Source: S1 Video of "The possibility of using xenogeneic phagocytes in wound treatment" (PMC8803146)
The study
The authors collect hemocytes (circulating blood cells) from larvae of the blue blowfly Calliphora vicina around the onset of metamorphosis, characterise them, and test in culture how they behave in simple models of a wound.

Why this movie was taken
It is part of the in vitro wound model. Prepupal hemocytes, untreated apart from culture, are kept in a dish with fragments of fresh pig muscle. The medium is described as buffered saline with 20% heat-inactivated larval plasma and antibiotics. There is no stain or fluorescent marker: this is phase-contrast time-lapse of live cells in a single panel. According to the caption, a red arrow marks the large muscle fibre; it is not visible in the first or last frame. The hemocytes contain many granule-like inclusions in the cytoplasm. Scale bar 10 µm (black, lower right). Playback is 120 times real speed; no clock is printed, and the frame interval and total duration are not stated.

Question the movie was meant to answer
How do the insect hemocytes behave, singly and relative to one another, in the presence of large pieces of vertebrate muscle, and does the muscle change over time?

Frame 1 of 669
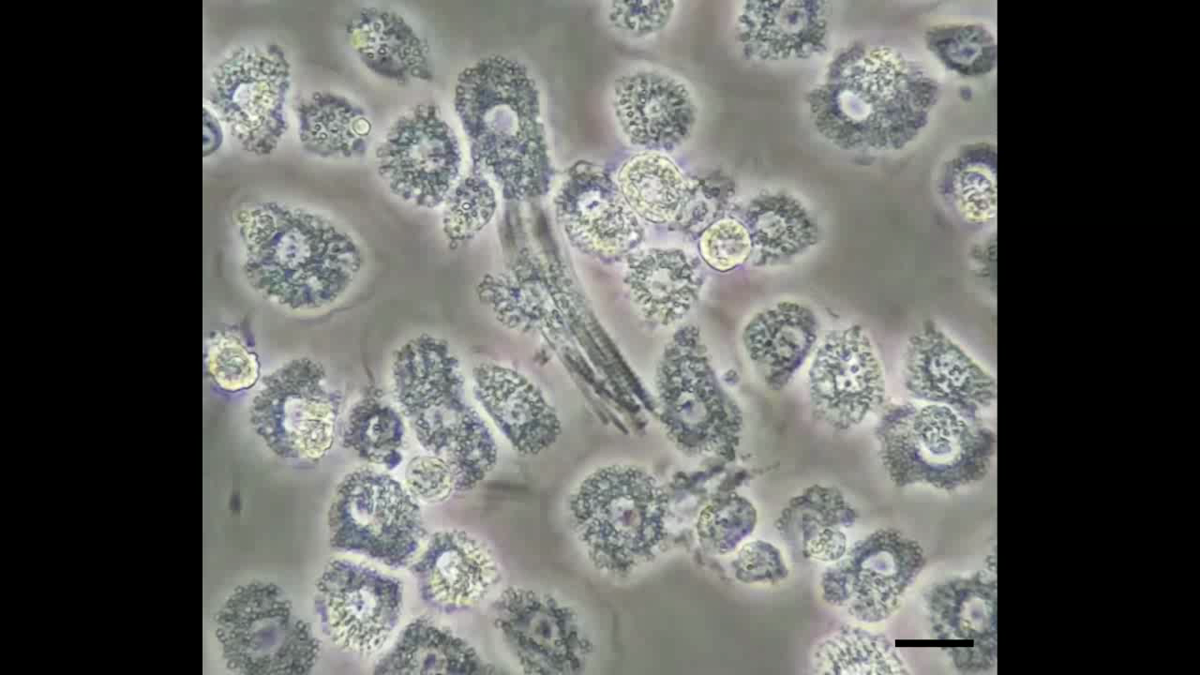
The hemocytes here are blowfly blood cells taken around the onset of metamorphosis, when, in flies generally, phagocytic hemocytes help clear dying larval tissues; in Drosophila pupae they break larval muscle into fragments called sarcolytes [PMC12393715]. They normally recognise debris at their surface, wrap actin-driven membrane around it and digest it in phagosomes fused with lysosomes. The experiment offers them prey of a foreign kind, pig muscle. The main piece shows about 37 µm of its length, roughly three times that of most cells, so one phagocyte probably could not engulf it whole. The cells might ignore it, nibble it, gather around it or break it down with secreted enzymes.

At the start, most hemocytes are already attached and flattened, with a pale nuclear region surrounded by cytoplasm packed with granules, probably phagosomes, lysosomes and storage inclusions. A few remain round and highly refractile, so they are poorly spread or perhaps unhealthy. The muscle keeps its lengthwise bundles of myofibrils, which fray apart at the lower end. One large hemocyte covers its upper end, another lies across its flank, and others crowd nearby, while many are scattered singly. Contact has therefore begun, but a still frame cannot show whether cells were recruited or settled there by chance, or whether they caused the fraying.

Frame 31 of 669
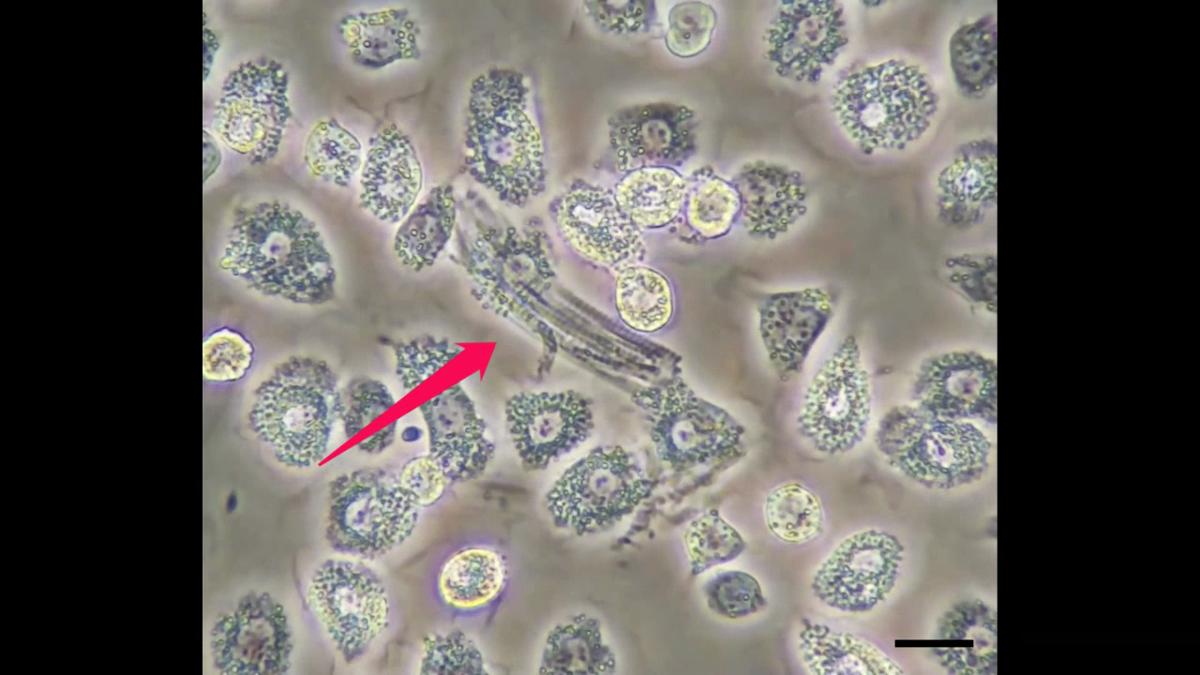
The hemocytes are now pulling on the muscle as well as touching it. The flank cell has spread across the fibre, carrying its nucleus over the myofibrils, while the cell beside the frayed end has made contact with it. The cell covering the opposite end has separated, exposing splayed myofibrils, and the fibre has turned and bent between its remaining contacts. Most neighbours stayed near their original places, so actomyosin traction through these adhesions is a likelier cause than drift, though flow could contribute.

A thin strand now projects from the flank, but cross-striations persist, so the sarcomeres remain at least partly ordered; this looks like mechanical loosening rather than demonstrated digestion.

Attachment is also dynamic elsewhere. A granular cell near the fibre and another farther away rounded up from flatter shapes, so the earlier suggestion that round cells were poorly spread or unhealthy was too narrow: some are retracting. There is no clear convergence on the muscle yet, which leaves chemotactic recruitment unproven.

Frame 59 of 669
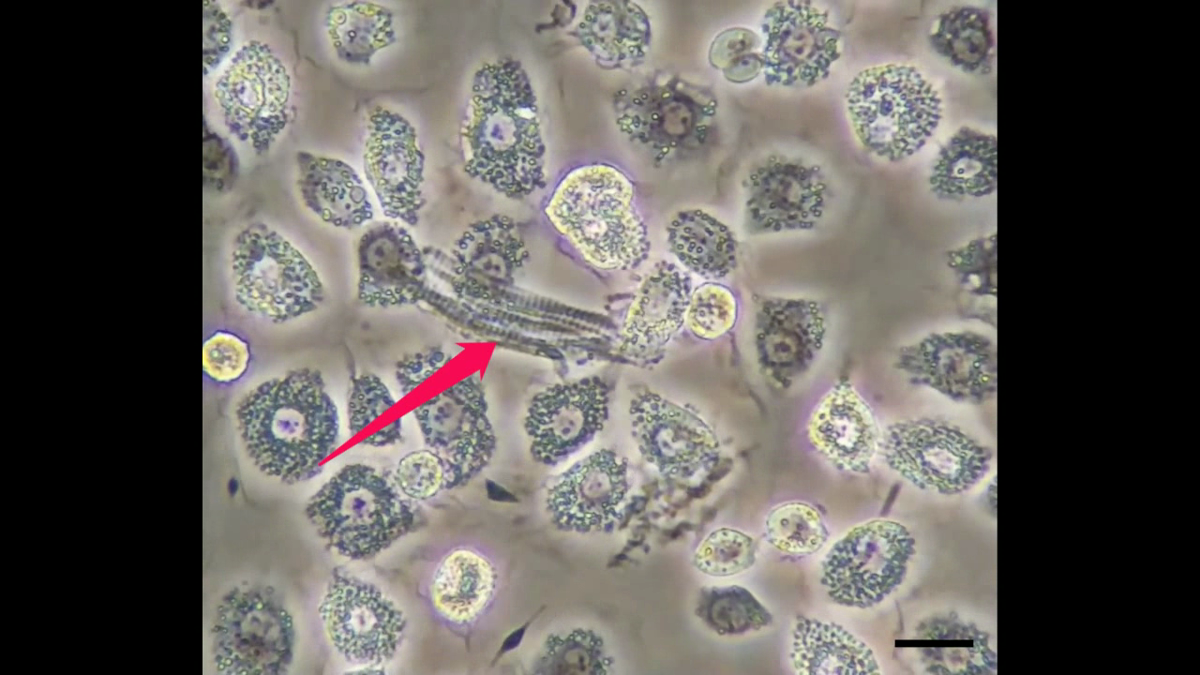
The hemocytes are exchanging their grip on the muscle, and its orientation changes with them. The cell by the frayed end loses contact early, while the cell at the opposite end shifts away from the flank cell and that end of the fibre travels with it. This fits traction through a stable adhesion, as that cell's other neighbours move much less.

The round, refractile cell beside the fibre then settles against the freed end and, late in the interval, flattens over it into a thin, granular sheet. Rounding is therefore reversible in this cell, probably through renewed adhesion and actin-driven spreading. Because it began close by and the fibre also swung, this is local capture rather than proof of chemotaxis.

The flank cell has meanwhile withdrawn from much of the fibre, exposing orderly striations: its coverage has not visibly dissolved the sarcomeres. Two hemocytes above now press tightly together, but overlap or adhesion could explain this without fusion.

Much smaller dark bodies, about 4 µm across and without visible granules, also move among the cells. One lies between two neighbours below, disappears, and a few frames later an angular one emerges on the far side of a granular hemocyte, so it probably slid underneath. These may be a small hemocyte type or shed cytoplasmic fragments.

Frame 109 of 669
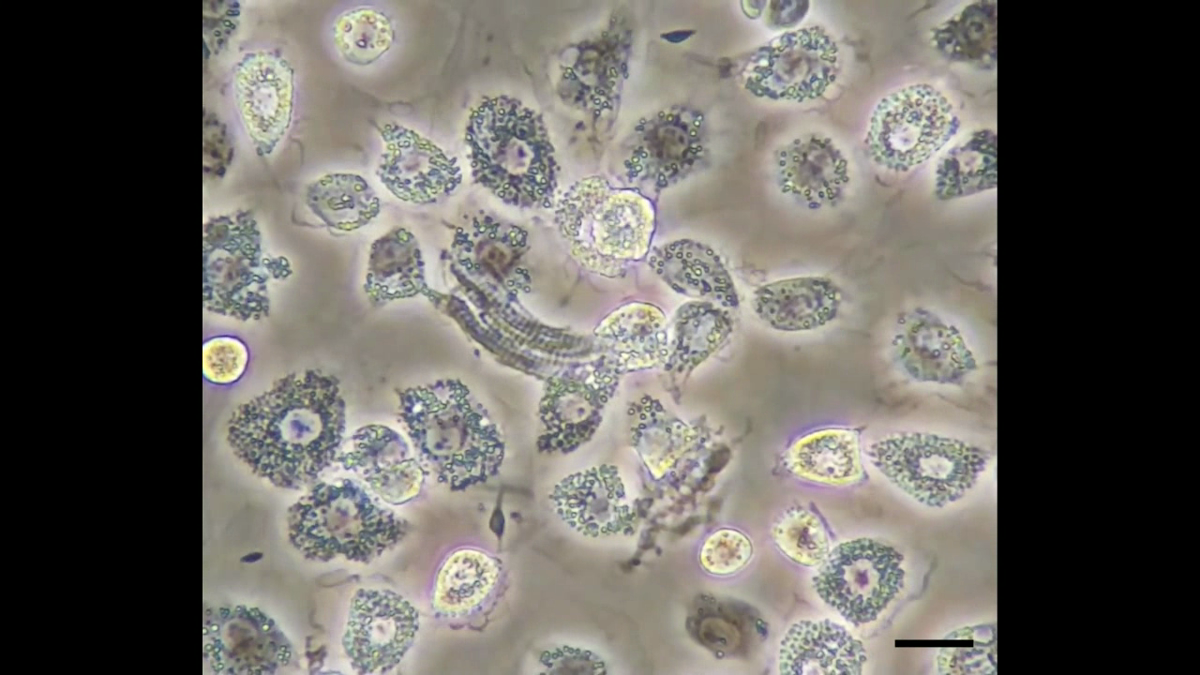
The hemocytes now load the muscle from several sides, and it bends. The granular sheet that had spread over one end contracts early into a bright dome but keeps its contact, so that spreading was not yet committed engulfment. A granular neighbour below then extends up to the same end and, by the last frame, spreads onto it. At the opposite end, the anchoring cell draws back but stays joined by a narrow granular bridge. With the flank cell still attached, the fibre bows around it, probably under actomyosin pulling through these adhesions. Striations persist along the bend, so the change is deformation, not visible digestion.

Beyond the domed cell, a second round cell flattens, and a small chain of touching hemocytes forms. This is local clustering, perhaps through cell-cell adhesion, and does not show attraction to muscle. In the tight pair above, a rounded cell shifts across its flattened partner while their boundary reappears, which favours overlap over fusion.

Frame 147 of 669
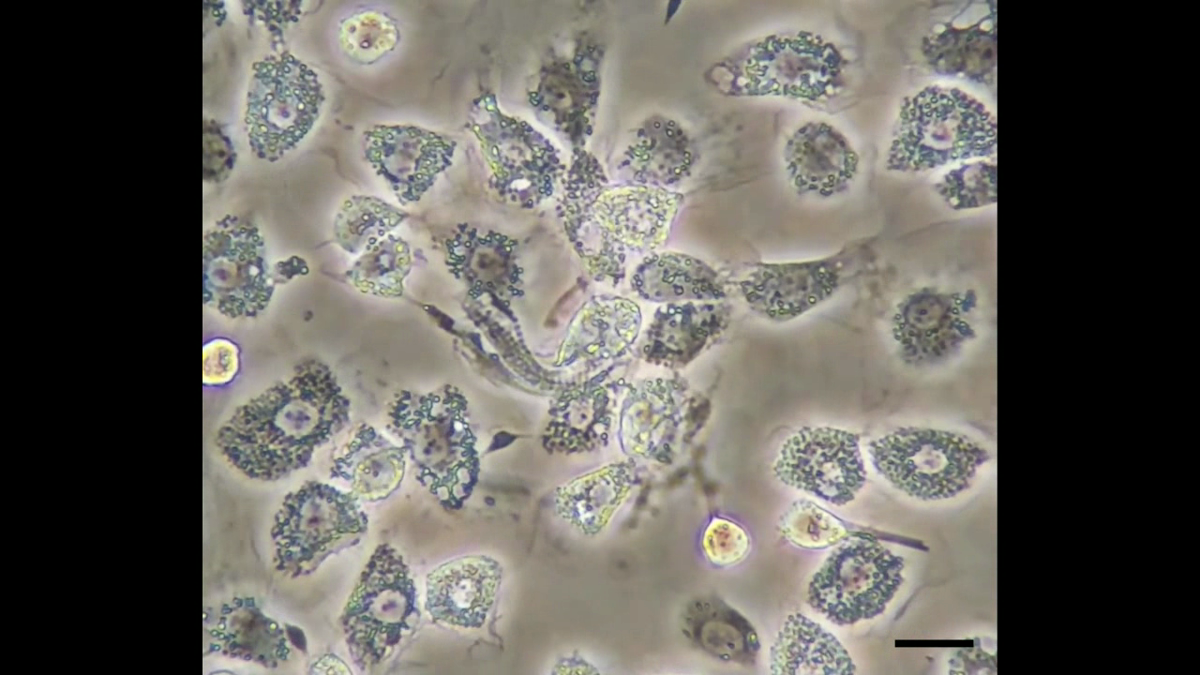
The hemocytes are now teasing the muscle apart along its length. The anchoring cell's granular bridge shrinks away early, while the flank cell keeps hold of a few thin myofibril strands at its margin; the fibre then opens into separate strands with gaps between them, clearest late in the interval. The domed cell spreads briefly, contracts and shifts upward, exposing the striated far end between it and the granular cell below. There a thin strand with a dark tip peels off the fibre and, late on, swings up out of focus beside the domed cell. Uneven actomyosin traction on weakly bound myofibrils probably explains both the splitting and the peeling. Secreted proteases could have loosened the links, but surviving striations give no direct sign of it.

A nearby hemocyte spreads over the dark debris, which breaks from a compact clump into scattered particles; some may be hidden or engulfed. A round cell extends a short process toward it. Farther off, a straight dark rod, with about 10 µm exposed, emerges between another bright cell and its neighbour. It resembles the loose myofibrils given to hemocytes elsewhere in this study, so it is probably one.

Several bright cells flatten elsewhere, and the hemocytes around the muscle now form a more continuous chain. Most began nearby, so this is local aggregation, with long-range recruitment still unproven.

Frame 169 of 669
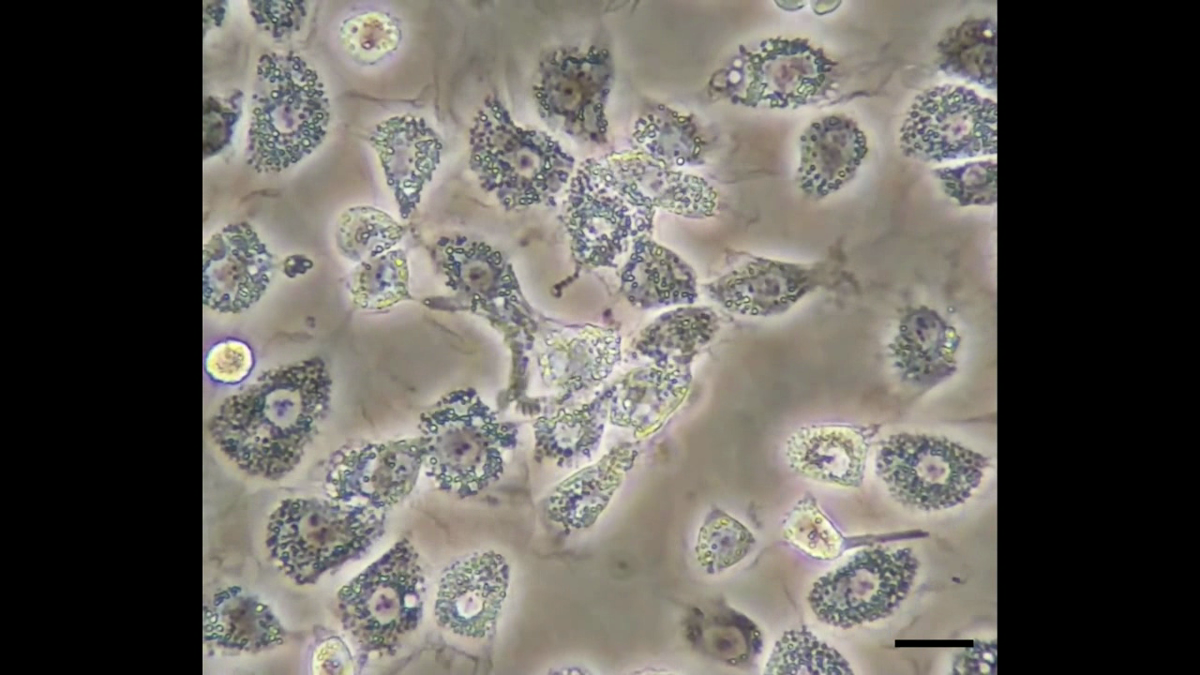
The hemocytes are now shifting their hold on the muscle, and the flank cell is reclaiming it. From mid-interval its granule-filled cytoplasm advances down the fibre, probably as an actin-driven extension along its surface, while the separated strands draw back together. The splitting is thus partly reversible, but not wholly. The strand that had peeled off becomes a bent, beaded piece about 5 µm long, apart from the fibre and hanging from a cell in the group above. Traction on a frayed end probably tore it loose, a small version of the fragmentation hemocytes perform on larval muscle in Drosophila pupae [PMC12393715].

The domed cell rounds, then flattens into a thin sheet beside the fibre, and late on the muscle's lower end pulls clear of the cells there and swings into a hook. Releasing adhesions at one end while traction continues at the other would explain this. Less striated muscle is exposed, but covering and bending could account for that without digestion.

A small dark spindle-shaped body moves about 9 µm from between two hemocytes and comes to lie along the fibre; crawling or pulling by its tail threads could carry it. The scattered debris fades as nearby cells change shape, which may be uptake or drift. The round cell that reached toward it has flattened, and hemocytes below and left of the muscle link up without showing recruitment.

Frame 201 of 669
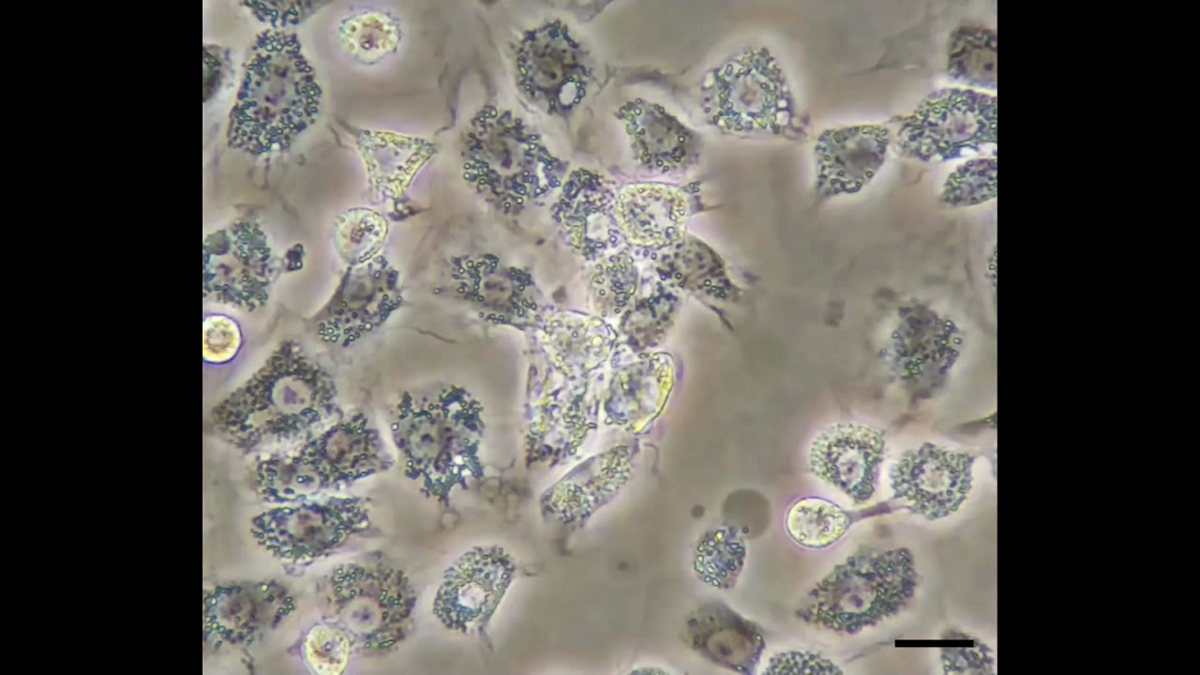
The hemocytes have now closed over the muscle together. Its hooked lower end holds its shape at first, then is drawn against the cluster around mid-interval; soon afterwards, the granular cells beside it spread into one continuous mass and no distinct striated strand remains exposed. That is only some ten frames, probably about a minute of real time at ordinary playback rates, so folding and covering are far likelier than digestion of the fibre. The small torn-off piece, still banded, shortens against the cell above and is nearly gone by frame 191; it is small enough to be engulfed, but it may only be hidden. Insect hemocytes are known to encapsulate objects too large for one phagocyte; this may be an early version, but the frames cannot show whether the muscle is enclosed. The flank cell now keeps only a narrow contact with the mass.

The chain above compacts too: the spindle-shaped hemocyte at its outer flank withdraws its trailing process, moves about 8 µm inward and presses against its neighbours. Because it joins cells rather than exposed muscle, cell-cell attachment explains this as well as chemotaxis does.

Away from the muscle, the hemocyte that had reached toward the debris rounds up, then within about two frames loses its bright outline and swells a clear, granule-free balloon that grows from about 4 to 6 µm. So abrupt a change favours membrane failure and lytic death over an ordinary bleb.

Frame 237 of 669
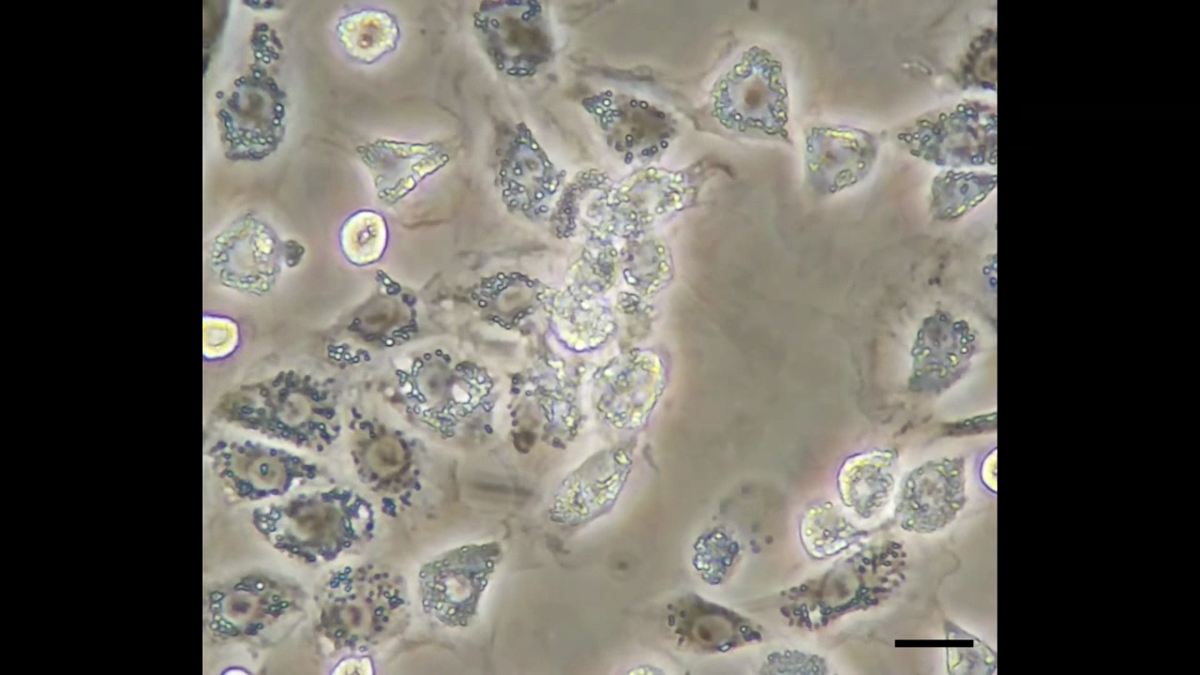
The hemocytes are now rearranging around the muscle rather than sealing it in. Their continuous mass resolves late into separate cells: one contracts into a bright dome about 8 µm across, with a gap between its neighbours below. No distinct striated fibre reappears. The muscle may be folded beneath them or fragmented, but its fate is hidden, and the loosening weakens my early-encapsulation reading.

Beside the cluster, a granular hemocyte advances about 6 µm, ending beside the mass. Pale round bodies lay just outside it at first; by mid-interval they are gone and pale vacuoles line that margin. This is suggestive of phagocytosis, though blebs or vacuoles of its own could look the same. Farther off, the dark rod held by the bright cell is lost from view as that cell and its neighbours close around it, which could be uptake of a loose myofibril or simple covering. The granular hemocyte's neighbour peels away from an overlapping partner and elongates, so movement is not uniformly toward muscle.

In the ballooned cell, dark specks appear inside the clear bulge and change position from frame to frame, as granules would if they diffused freely in dilute cytoplasm; this strengthens the case for lytic death. Elsewhere, one hemocyte leaves its neighbour and becomes round and refractile.

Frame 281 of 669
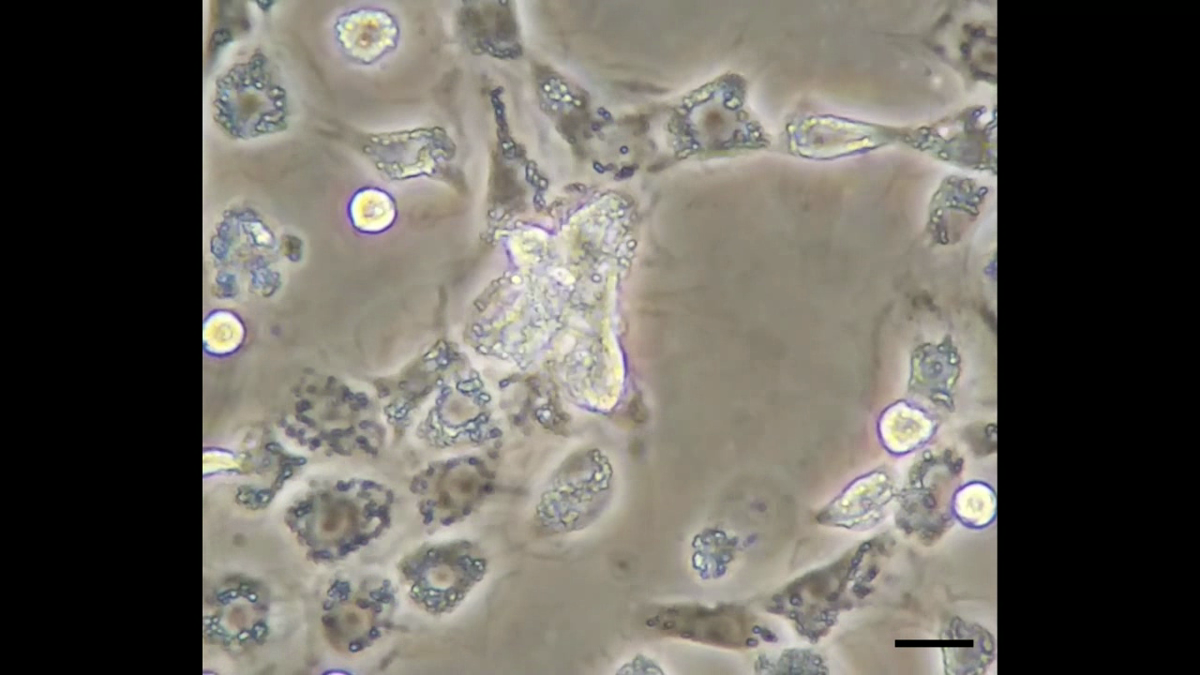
The hemocytes around the hidden muscle are pulling back into one compact aggregate, so the loosening I described was temporary and early encapsulation is again plausible. The gaps close first; around mid-interval the mass still has two lobes with a rounded cell at its flank. Late on, the lobes join, and the small granular neighbour on that flank is overlapped or absorbed. The mass shortens from roughly 34 to 29 µm and brightens, suggesting that cells are contracting and piling up. Its outer edge becomes smooth and arched, as expected under shared actomyosin tension through cell-cell adhesions. Nodule formation without a muscle core would look similar, and no striated fibre is visible.

The oval hemocyte below loses contact as the mass retracts, while the one above stretches into a spindle toward it. Farther off, hemocytes elongate and join end to end, whereas one of a bright pair rounds up: adhesion is not confined to muscle.

A lone hemocyte well away from the group, which had drawn in its edges, abruptly breaks into disconnected clumps of granules between frames 249 and 251 and never regains an outline. Lysis probably explains this, so cell loss goes on alongside aggregation. The pale vacuoles in the nearby phagocyte candidate disappear, probably too quickly for digestion, which weakens that interpretation.

